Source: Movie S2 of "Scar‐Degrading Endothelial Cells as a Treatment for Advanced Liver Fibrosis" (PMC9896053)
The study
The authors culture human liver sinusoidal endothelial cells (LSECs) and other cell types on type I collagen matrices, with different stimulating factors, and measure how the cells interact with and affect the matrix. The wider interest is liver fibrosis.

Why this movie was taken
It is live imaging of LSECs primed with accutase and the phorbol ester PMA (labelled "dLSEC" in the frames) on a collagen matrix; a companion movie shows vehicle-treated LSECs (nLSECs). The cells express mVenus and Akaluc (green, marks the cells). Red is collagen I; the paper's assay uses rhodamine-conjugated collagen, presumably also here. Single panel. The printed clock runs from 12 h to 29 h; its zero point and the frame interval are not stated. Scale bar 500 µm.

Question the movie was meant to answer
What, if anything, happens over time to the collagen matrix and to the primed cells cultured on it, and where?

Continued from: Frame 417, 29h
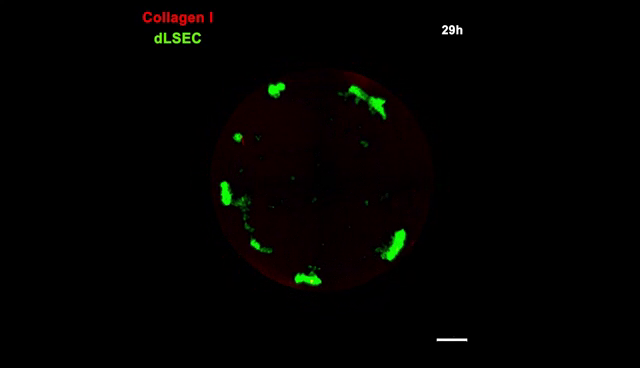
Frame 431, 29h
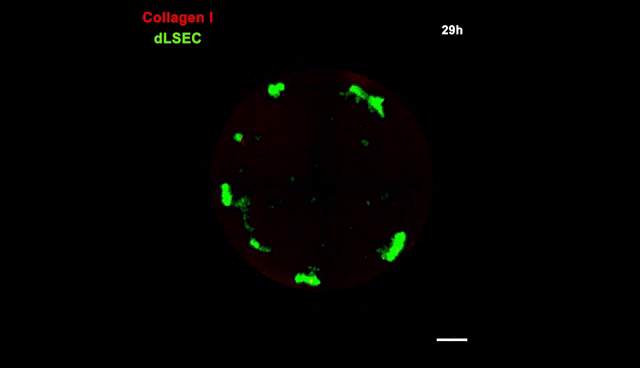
The primed LSECs continue to condense within their separate masses, now by small amounts. The right-hand arc and left mass each shorten by about 35–40 µm, mainly from one end, while their other ends stay nearly fixed. That one-sided retraction fits actomyosin tension, or residual elastic recoil, pulling against a remaining attachment. The upper-right cord's tail withdraws by a similar amount, so the notch opens to nearly 1.9 mm, but its two pieces remain linked. The collagen speck stays within the bottom mass.

Interior clusters shift at most another 15–35 µm, consistent with residual recoil or pull toward the rim, though crawling could explain steps this small.

The remaining collagen signal outside the upper-right cord dims slightly. A faint, straight-armed dark cross through the centre suggests tiled-image shading, so not all of the low central signal is collagen loss. The movie ends with contraction and tearing plainly visible. Loss of nearly all collagen signal is equally plain, and because the vehicle-treated companion keeps about 95% of its own, degradation is the best explanation; what did the cutting is not shown.

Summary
Primed LSECs first contract their collagen and then lose it. They probably grip it through integrins and pull with actomyosin, while PMA may also raise their collagen-cutting proteases. From 14 to 16 h, mVenus-marked cells resolve into a dense rim around scattered cells and chains. The rim narrows from about 4.1 mm to 3.5 mm by 21 h, fairly steadily at 0.1–0.15 mm per hour until about 19 h. Nearby matrix marks move inward with it until about 20 h and collagen packs just outside it, showing mechanical coupling, while the centre barely moves. Gaps open in the rim from 15–17 h. From about 23 h the rim stops closing, and its segments shorten lengthwise. By 27–29 h links fail, cords collapse into compact masses, and interior clusters shift.

Collagen signal dips everywhere from 12 to 14 h, changes little inside the rim until 18 h, then disappears: inside the rim first (19–24 h), earliest toward the right, then outside it (24–27 h). Less than a tenth of the starting signal remains by 27 h and about 3% at the end. In the vehicle-treated companion about 95% persists and the outer limit does not move, so the loss is not ordinary bleaching or drift.

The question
Largely answered. The matrix around the rim is pulled inward (14–20 h); collagen is lost beneath the interior cells (19–24 h), leaving collagen-poor ground with torn-looking borders at the rim breaks, and then outside the rim (24–27 h). The cells go from a near-continuous rim with interior chains (16 h) to separate dense masses (29 h), while most interior mVenus signal fades from 19 h onward. The companion cells form no rim and their matrix stays nearly intact, so combined contraction and collagen degradation by or around primed cells is the best reading. Limits remain: this is one well of each kind, the companion shows fewer cells in view, a local sinking of the gel could add to the dimming, and neither movie identifies the protease. In other work intact collagen I was cut by MMP-1 but not measurably by MMP-9 or trypsin (PMC2391116), so the MMP-2 and MMP-9 that PMA raises in endothelial progenitor cells (PMC6333344) may not be the whole answer.

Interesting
1. Contraction is concentrated at the rim. Cells there may be denser, or the matrix less firmly anchored than in the centre. The pattern is clear, the cause uncertain. Traction mapping with beads, blebbistatin and laser cuts would test whether the rim carries actomyosin tension.

2. The collagen limit shrinks as an even circle, sharpens, passes over a stationary patch and comes to rest on a fixed circle about 3.7 mm across, probably the well floor. The simplest reading is a thick gel whose out-of-focus glow vanishes as it is eroded; sinking is the alternative. I am confident it is not simple inward towing. Confocal z-stacks, released collagen fragments and a metalloproteinase inhibitor would separate these.

3. The cords' final collapse (27–29 h) comes after most collagen has gone, and the widest rim gap opens on the side that dims first. Failing matrix may remove the anchorage that resisted tension; the collagen speck travelling with one mass could be gathered or internalised collagen. Confidence is moderate for the order, low for the cause. Metalloproteinase inhibition should delay the collapse if proteolysis drives it. Interior chains stay thin as they fade, so defocus is a poor explanation; viability staining would test whether those cells die, and lysosomal labelling would test uptake.

